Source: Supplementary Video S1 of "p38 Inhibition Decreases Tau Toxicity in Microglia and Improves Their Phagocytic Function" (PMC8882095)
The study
The authors add soluble recombinant human tau (full length, 2N4R) to primary microglia cultured from newborn C57BL/6J mice, and test how the cells respond and what part phagocytosis and p38 MAPK signalling play.

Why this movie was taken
It is the basic comparison of treatments, with no inhibitor. Three panels side by side: PBS control (left), LPS 1 µg/ml, a bacterial inflammatory stimulus (middle), tau 0.5 µM (right). Imaging began right after the treatment was added. Grey is the transmitted-light image of the cells. Orange lines are the software's outlines of the cells, used to measure the area they cover (confluence). Red marks Cytotox Red, a nucleic acid dye used to report cell death. Incucyte S3, 10x objective; the methods give one image per hour. The printed clock runs from 0d 0h 0m to 2d 0h 43m. The scale bar in each panel reads 400 µm.

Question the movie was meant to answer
How do the shape, covered area and Cytotox Red signal of the microglia compare between the three treatments over two days?

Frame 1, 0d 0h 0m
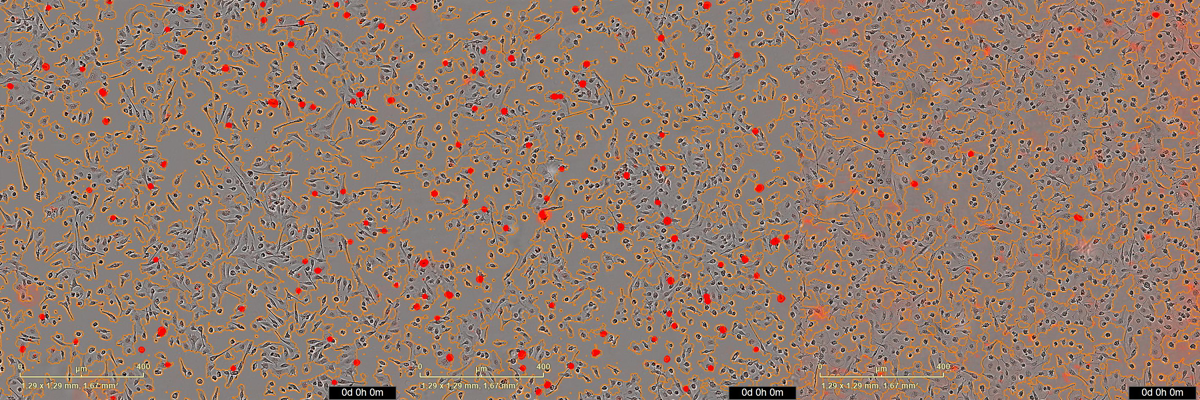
Primary microglia, the brain's resident macrophages, survey their surroundings with actin-driven protrusions and engulf debris and proteins. Their spread area reflects a balance between adhesion and protrusion on one side and contraction on the other. In other work, LPS acts through TLR4 to activate NF-κB and MAPKs, including p38, and primary microglia bind soluble tau through the receptor CX3CR1 and hold it inside within minutes [PMC5558740]. The experiment asks whether soluble tau changes their shape as an inflammatory stimulus does, and whether it kills them. Cytotox Red reports death because it reaches nucleic acids only once the plasma membrane leaks.

At this moment the cells show their state before any slow response can develop. All three cultures mix small rounded cells, spindle-shaped bipolar cells and thin, flattened cells, with bare substrate between them, so mixed morphology is the baseline. The tau well is more crowded: bare ground is roughly half that of the PBS and LPS wells. Compact Cytotox Red spots mark cells already dead, probably from isolation and plating; there are about 50 to 60 in the PBS and LPS wells but only five with tau. Both this scarcity and the diffuse Cytotox Red haze recur in tau wells of the study's other movies, so they probably come with the tau itself, which may bind the dye or hide early corpses, rather than from a healthier culture. Each well is best judged by its change from its own start, and early death counts with tau deserve caution.

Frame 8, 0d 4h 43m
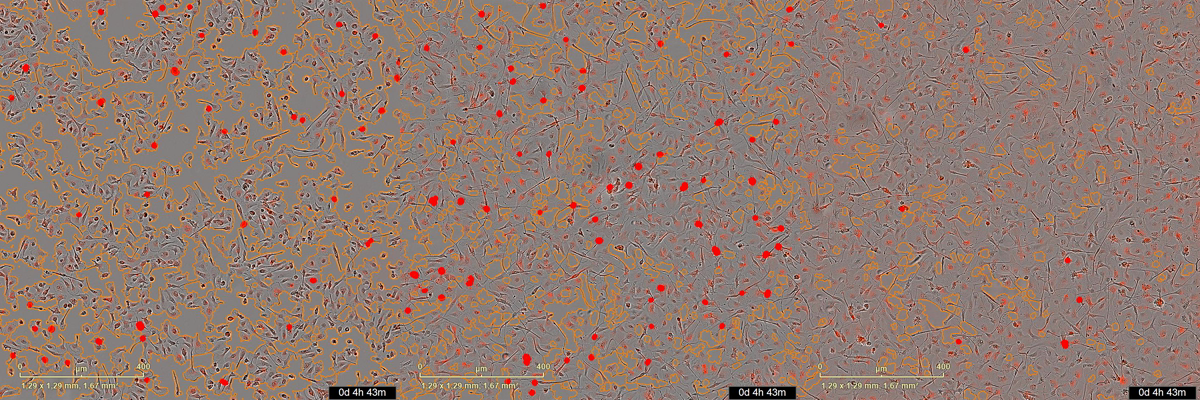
Microglia given tau close their remaining gaps first. Within 43 minutes many of their rounded cells flatten, and by about 1 h 43 min bare ground falls from roughly 14% to 5%, leaving thin sheets crossed by long, narrow processes. The outlines now mostly enclose leftover gaps. LPS-treated cells begin just as early from a barer well, falling from about 32% bare to 18% over the same time and to 7% by now, so tau's lead is moderate and partly reflects its more crowded start. PBS cells flatten far less and keep about a quarter of their ground bare, so settling after plating cannot explain the spreading alone. This is too quick for proliferation; receptor signalling to actin and adhesions probably drives protrusion, with p38 a candidate not tested here.

Cytotox Red now reports two things. Bright compact spots, marking dead cells, stay few with tau. Faint grainy signal, however, builds up inside intact cells of all three wells over the first hours, PBS included, and is no weaker with LPS than with tau. Intact cell shape argues against lysis; the cells may be engulfing dye-bound material, or a little dye may enter living cells. Neither requires tau. The early haze clears over the same period, but in a companion movie it also clears when phagocytosis is blocked, so it probably settles or disperses rather than being eaten.

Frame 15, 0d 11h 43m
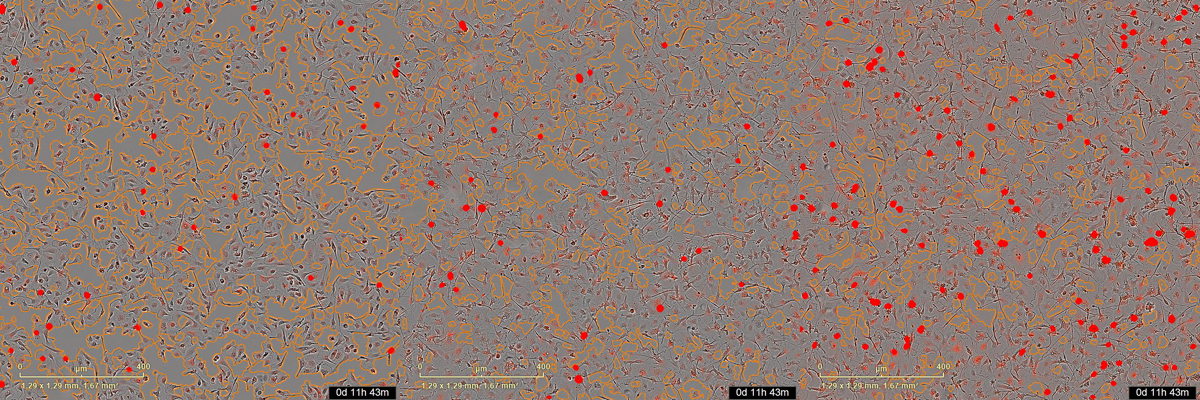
Tau-treated microglia now begin to lose membrane integrity, hours after they spread. Their bright, compact Cytotox Red spots stay near ten until about 7 h, reach about 60 by 9 h 43 min and about 100 by now, so the well that showed the fewest now has the most. Most of these cells still form a spread layer, so death affects only a subset so far, though some gaps are reopening. Dye entry comes late in dying, so the damage probably began earlier; overload with ingested tau or sustained stress signalling are possible causes.

LPS-treated cells stay widely spread while their compact spots halve. Spreading alone therefore does not lead to death over this period. Dead cells there may be engulfed by neighbours or detach. Cells in the LPS and PBS wells carry as much grainy signal as tau-treated cells without a rise in death, so this signal neither needs tau nor predicts lysis. PBS cells spread slowly into bare areas, which shrink from about a quarter to a sixth of the field, with no surge in death.

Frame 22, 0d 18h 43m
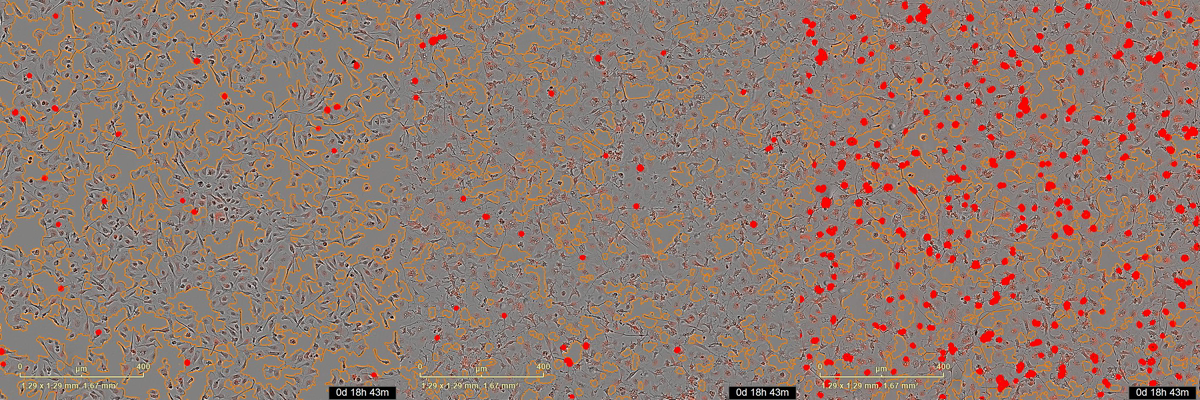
Death in the tau-treated culture shifts from a small subset to a large minority. Compact Cytotox Red spots rise steadily, from about 100 to 200, while PBS and LPS cells show no such rise. New dead cells appear scattered among intact neighbours rather than spreading from one focus, so individual microglia probably reach a lethal threshold at different times. Spots accumulate because membrane failure outpaces removal; surviving phagocytes may be overwhelmed or impaired, but the movie cannot separate these.

The spread layer is now starting to break up. Bare ground doubles from about 4% to 8%, most clearly from about 17 h, and long, narrow processes become fewer, consistent with dying cells retracting and losing adhesion. Many neighbours remain flattened and carry grainy signal, so that signal does not mean imminent lysis.

LPS-treated cells stay spread with few dead cells, strengthening the separation between activation-like spreading and killing. PBS cells pause in their spreading, with bare ground steady near a sixth to a fifth of the field and no rise in death. All three fields jump to new ground in the last hour, by roughly 240 µm in the tau well, so the larger bare areas now seen with PBS are mostly a different place rather than retraction.

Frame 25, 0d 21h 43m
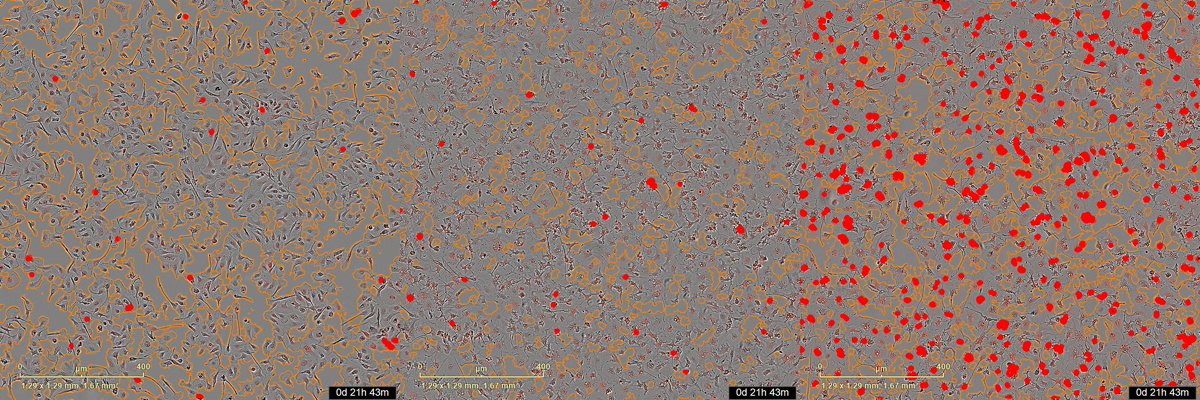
Membrane failure in the tau-treated culture continues at about its earlier pace. Compact Cytotox Red spots rise by roughly 30% over these three hours, to about 260, and the rise holds on ground present in successive frames, so it is not a change of place. More spots also sit in pairs, short chains and clumps. Live microglia may be gathering corpses, or loosened dead cells may be sticking together; overlapping spots make the true rise, if anything, larger.

The survivors still remodel the layer. A large gap widens by 19 h 43 min and is then partly crossed and narrowed by cells by 21 h 43 min, while other gaps open nearby; overall bare ground creeps only from about 8% to 9%. Tissue-like cover is therefore a shifting balance of retraction and re-spreading, rather than one steady collapse. Many intact, flattened cells hold grainy signal as clusters of small dots near the cell centre, which fits dye-bound material in endosomes or lysosomes, though no marker confirms this.

LPS-treated cells stay spread, and many now carry clustered granules too. PBS cells form a loose network with about a sixth of the ground still bare. Both have few dead cells, so sustained killing remains specific to tau here.

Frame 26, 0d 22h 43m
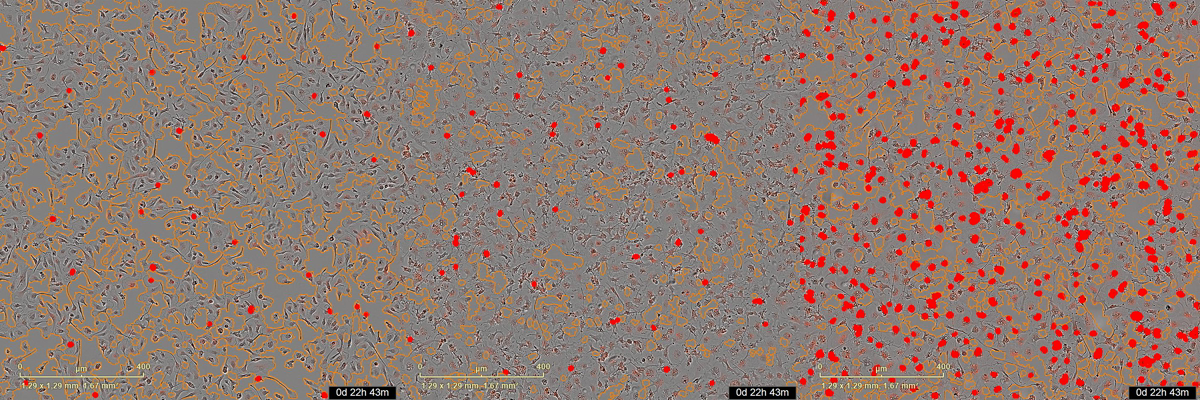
Tau-treated microglia remain a mixed population, with many dead cells beside flattened survivors. In all three wells the positions of dead cells change at once. Dead microglia do not migrate; the imaged field has jumped, by roughly 430 µm in the tau well, so most gaps and clumps cannot be followed from the previous hour. On the ground seen both times, tau's compact Cytotox Red spots rise by only about 6% and bare ground by about one percentage point, so death and loss of cover both continue, but modestly.

The population comparison still holds. Surviving tau-treated cells keep thin sheets, long processes and grainy signal near their centres, so part of the culture still maintains its membranes and adhesion. LPS-treated cells stay widely spread. Their spots rise by half even on shared ground, and PBS spots rise there too; a simultaneous small rise in wells with different treatments suggests easier detection as much as new death, and later frames must decide. PBS cells remain a loose network of spindle-shaped and flattened cells, with few spots.

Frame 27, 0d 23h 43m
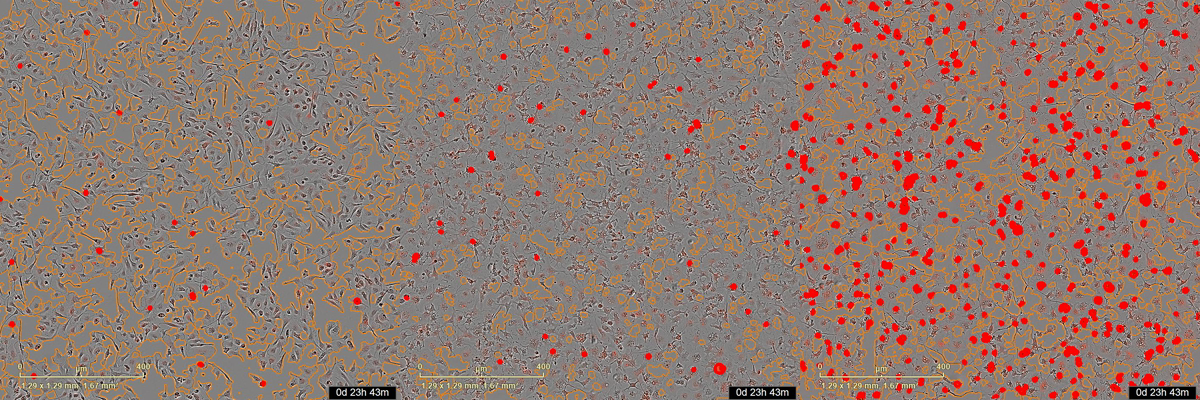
Dead microglia in the tau-treated culture mostly stay where they are this hour, while living cells exchange ground around them. The field has shifted again by about 225 µm, but many Cytotox Red spots and clumps can be matched by their arrangement. On shared ground the number of spots does not change. So over this hour clearance is slow and new death is modest, which supports accumulation of unremoved corpses. Whether the survivors are overloaded or impaired remains open.

Allowing for the shift, some gaps between matched corpses join into wider ones, while others fill: only about a quarter of the bare ground is the same as an hour ago, yet its total stays near 10%. Survivors are therefore both withdrawing and re-spreading, although very thin lamellae may escape the outlining. Many hold long processes and central grainy signal.

LPS-treated cells stay widely spread, and their spots, like those with PBS, fall somewhat on shared ground. Their brief joint rise is therefore better explained by detection than by a start of delayed death. PBS cells keep their loose network, with few dead.

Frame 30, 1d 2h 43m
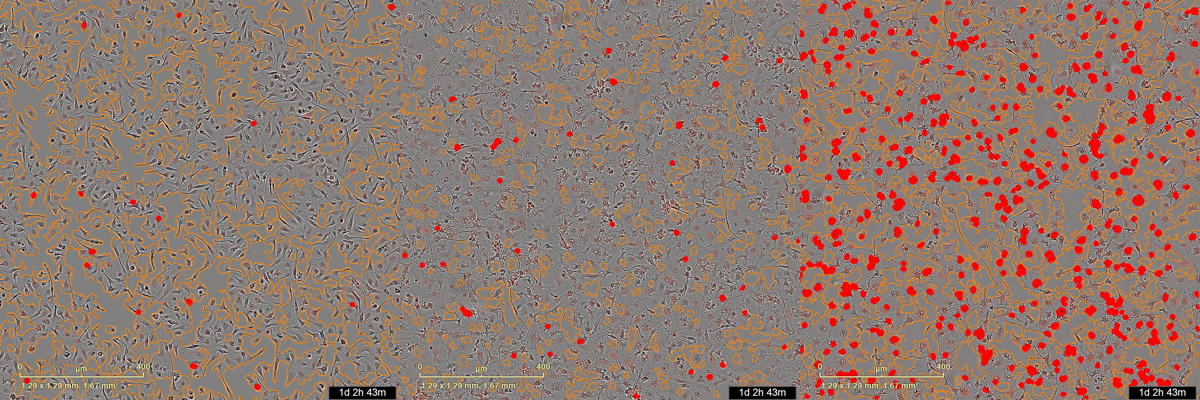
Corpse accumulation in the tau-treated culture is now close to a plateau, while its surviving microglia keep giving up ground. The number of compact Cytotox Red spots stays high without a clear rise, although clumping could hide modest new death: the spots' total area still grows by about 10%. Some dead clusters hold their places throughout and serve as landmarks: beside them, gaps open or widen in the first hour and mostly stay open. Over the three hours bare ground rises from about 9% to 14%. Loss of cover therefore continues without a matching burst of membrane failure, so retraction or thinning of living cells probably contributes. Many survivors are now more branched, with grainy signal held around the cell centre, and some still extend long processes.

Several dead cells in the PBS well also persist for these three hours. Slow clearance alone is therefore weak evidence that tau impairs the survivors' phagocytosis; tau may simply produce far more corpses. LPS-treated cells stay spread with few dead, and PBS cells keep about 85% of their ground covered, so neither shows delayed mass killing.

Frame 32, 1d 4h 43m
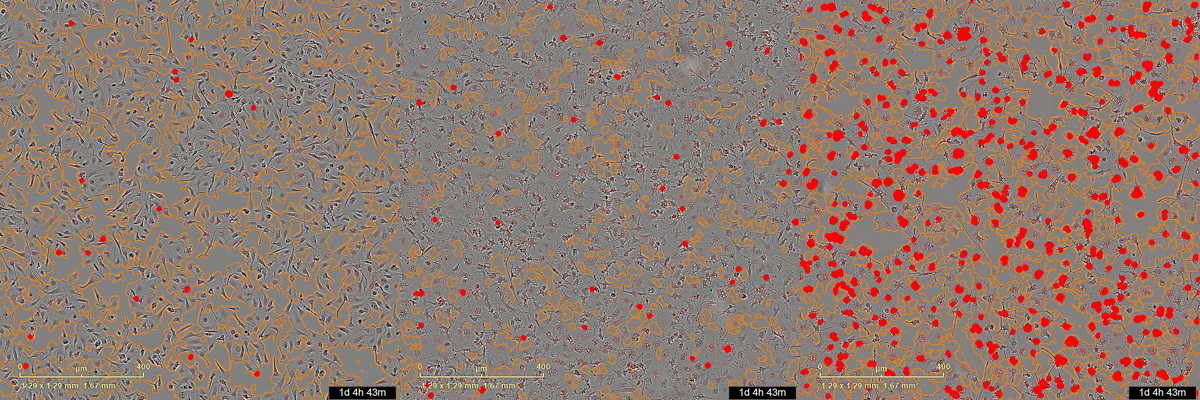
Tau-treated microglia hold their new state: corpses persist while survivors keep redistributing around them. Compact Cytotox Red spots stay numerous without a clear rise, so membrane failure has not resumed at its earlier pace. Bare areas are exchanged quickly between places, with only about a third of the bare ground the same from hour to hour: some gaps widen while branched cells and long processes reach into others. Slightly more ground is lost than regained, and bare ground grows from about 14% to 16%. The living cells therefore still have a working cytoskeleton, probably too few of them to restore cover. Some dead clumps change shape or spacing, perhaps because neighbours pull on them or because they are loosely attached.

In the LPS well, at least two matched clumps of dead cells shrink over these two hours, while total spots hardly change. This fits removal by phagocytosis or detachment, balanced by occasional new death. Several PBS corpses persist, though a few are lost. This turnover makes poorer clearance with tau possible, but so few events cannot separate impairment from sheer corpse load. LPS cells remain spread, and PBS cells still cover most of their ground.

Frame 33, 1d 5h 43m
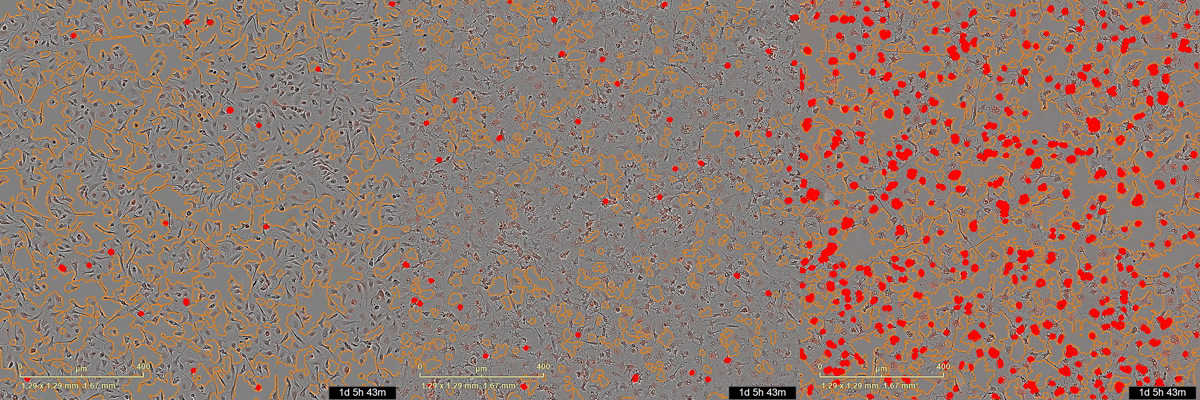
Survivors in the tau-treated culture still redistribute, and some dead cells now pack more tightly together. After allowing for a small field shift, several neighbouring Cytotox Red spots that formed loose pairs or chains appear as rounder, denser clumps. Living microglia could be pulling corpses together as they contract or begin to engulf them, though loosely attached cells could also drift into contact. Total spots do not clearly rise, so new membrane failure remains modest, but merging makes counts unreliable in both directions.

Living cover is lost on balance, with bare ground rising from about 16% to 19% in this hour. Gaps open beside some matched corpses, while branched cells with grainy signal extend into a formerly large bare area nearby. The survivors therefore still retract and protrude, without restoring the sheet.

Most PBS corpses keep their arrangement, with a few lost. In the LPS well, some dead cells disappear and others appear, leaving the total similar. This continued turnover fits a low background of death and removal, without delayed killing by LPS.

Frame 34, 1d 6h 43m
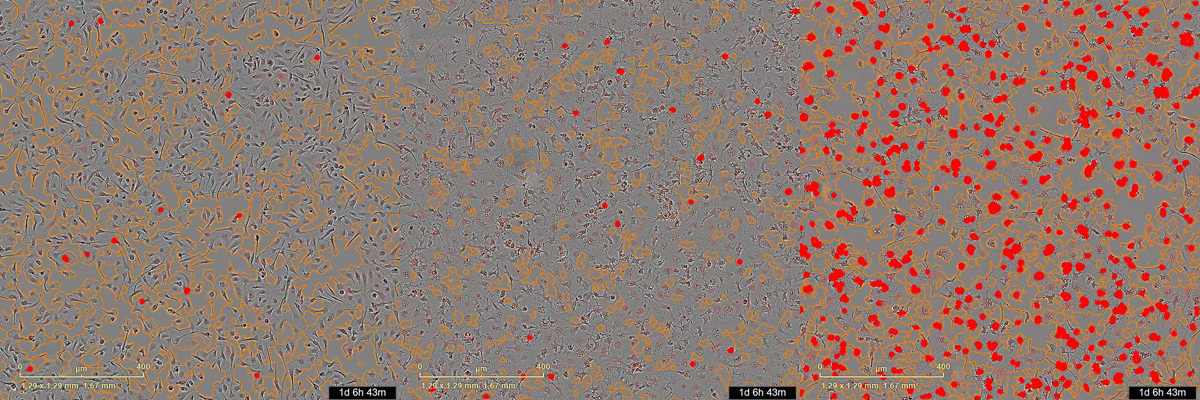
Dead microglia in the tau-treated culture are only loosely held, and the survivors keep moving cover around them. After allowing for a shift of the field by roughly 25 µm, many Cytotox Red clumps can be matched; several that had looked dense and rounded are now elongated or split into smaller spots, though others keep their shape. The tightening noted an hour ago was therefore not lasting for all, which weakens steady gathering or early engulfment as its cause. Neighbours pulling in different directions or poor attachment could explain both states. Total spots stay similarly high, so no new wave of membrane failure is evident.

Bare areas widen beside some matched corpses, while flattened, branched survivors with central grainy signal persist nearby, consistent with local retraction. Equal ground is re-covered elsewhere, so total cover holds this hour.

In the LPS well, dead cells fall to roughly half, with most losses on one side. Detachment or engulfment is possible, but such a sudden regional loss could also reflect focus. PBS keeps most of its few corpses. Living cells there cover most of the substrate in a loose network, and LPS cells remain widely spread.

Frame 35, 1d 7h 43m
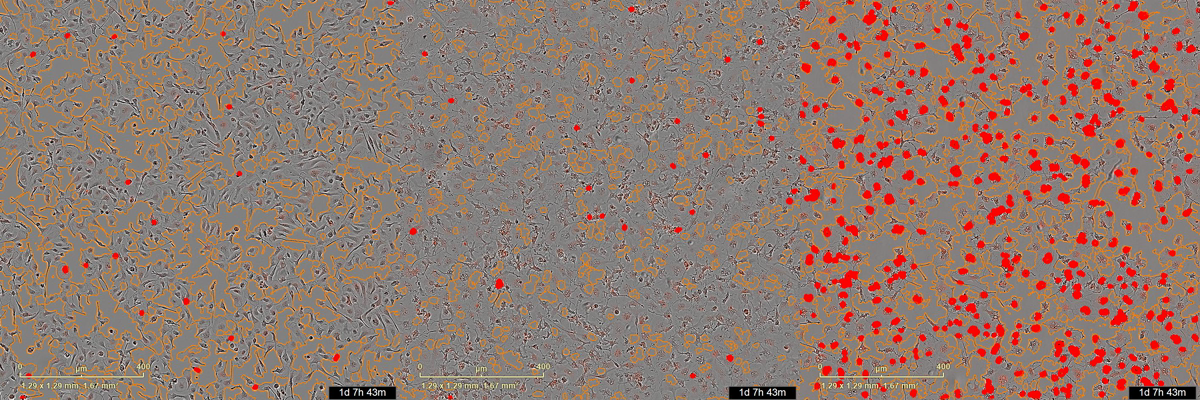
Tau-treated survivors keep withdrawing around a stable population of corpses. After allowing for a field shift of about 30 µm, most dead microglia in the remodelling area can be matched, and total Cytotox Red spots stay similarly high. Between these landmarks, neighbouring gaps join into a longer bare tract, leaving some grainy, branched survivors isolated, although re-spreading elsewhere keeps the total loss of cover this hour small. Fewer neighbours and weaker adhesion probably make the remaining sheet easier to break. Movement continues, however: an elongated cell with a long trailing process now crosses part of a gap. One isolated grainy cell may have died, since a compact spot now lies near its former place, but its identity is uncertain.

Dead-cell spots rise modestly in both PBS and LPS wells, including on the LPS side that had just lost them. That rebound makes clearance a weaker explanation for the earlier LPS fall. A change in focus or detection could explain the shared rise, although scattered new deaths are possible. PBS cells continue to cover most of their ground, and LPS cells stay widely spread.

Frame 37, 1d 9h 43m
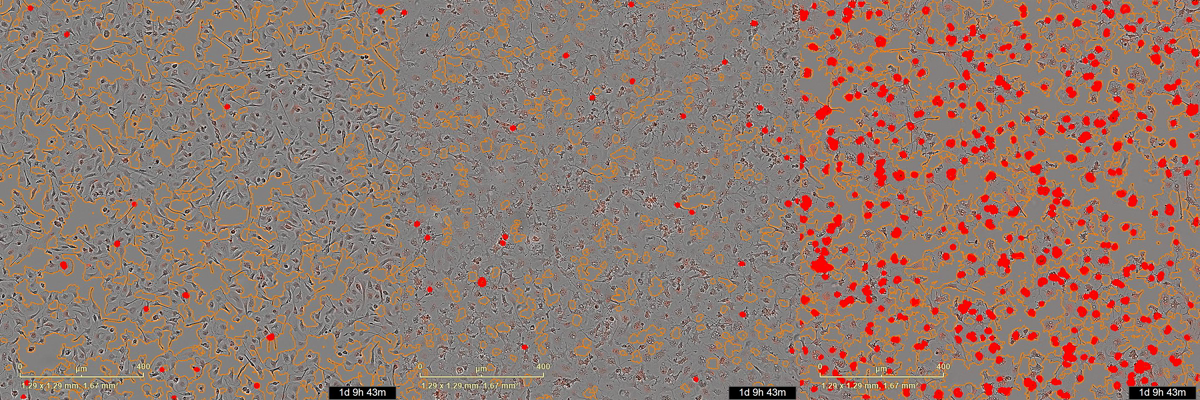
Surviving tau-treated microglia lose further ground, mostly in the second of these two hours, as bare substrate rises from about 19% to 23% without a new wave of Cytotox Red spots. Living cells must therefore be withdrawing or thinning, even though they keep processes and grainy signal around the bare tract. Dead cells among them keep being displaced, and the displacement is local. In the remodelling area most isolated corpses keep their spacing, but one loose cluster condenses over the two hours into a single dense clump, and another clump stretches into a chain by the first hour, then breaks up by the second. Drift of the medium should move corpses more uniformly, so pulling by attached survivors is a likelier cause, though uneven adhesion could contribute. One branched cell now has a compact spot at its centre; it may have died, or received a corpse from the broken chain.

In the LPS well, the largest dead clump also moves, by roughly 50 µm relative to several neighbours, so corpse displacement is not unique to tau. Neither LPS nor PBS continues its earlier rise in spots, which argues against the start of delayed killing.

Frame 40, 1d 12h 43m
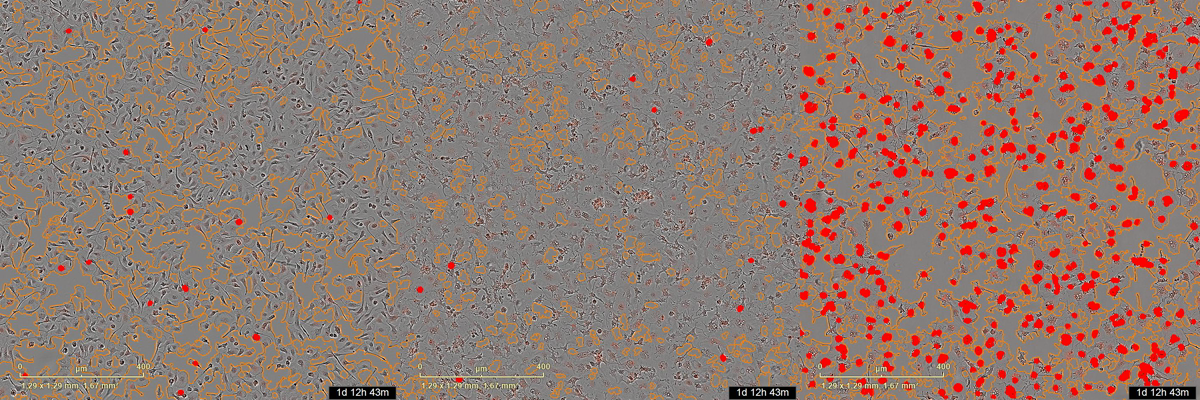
Surviving tau-treated microglia still move and extend processes while their layer opens into larger bare tracts, so loss of cover reflects withdrawal of living cells as well as earlier death. About a quarter of the field is now bare, while compact Cytotox Red spots stay similarly high, with no new wave of membrane failure. Bare ground also lasts longer: nearly half of it stays bare from one hour to the next. The branched cell that had a spot at its centre probably did not die: the spot comes off centre over the first two hours, and a cell in that place still holds long processes. It had more likely contacted a corpse. The long clump of dead cells nearby breaks up in the first hour, and its pieces then regroup and separate, again fitting loose attachment and pulling by neighbours.

In the LPS well, dead-cell spots fall to roughly half, mostly within the first hour, and stay low, while the PBS count barely changes. Engulfment or detachment is plausible, although the earlier fall rebounded and focus could contribute. The largest LPS clump persists for two hours, then only smaller spots remain nearby. LPS cells stay widely spread, many with granules clustered near the centre. PBS cells keep filling their gaps, with only about an eighth of the ground bare.

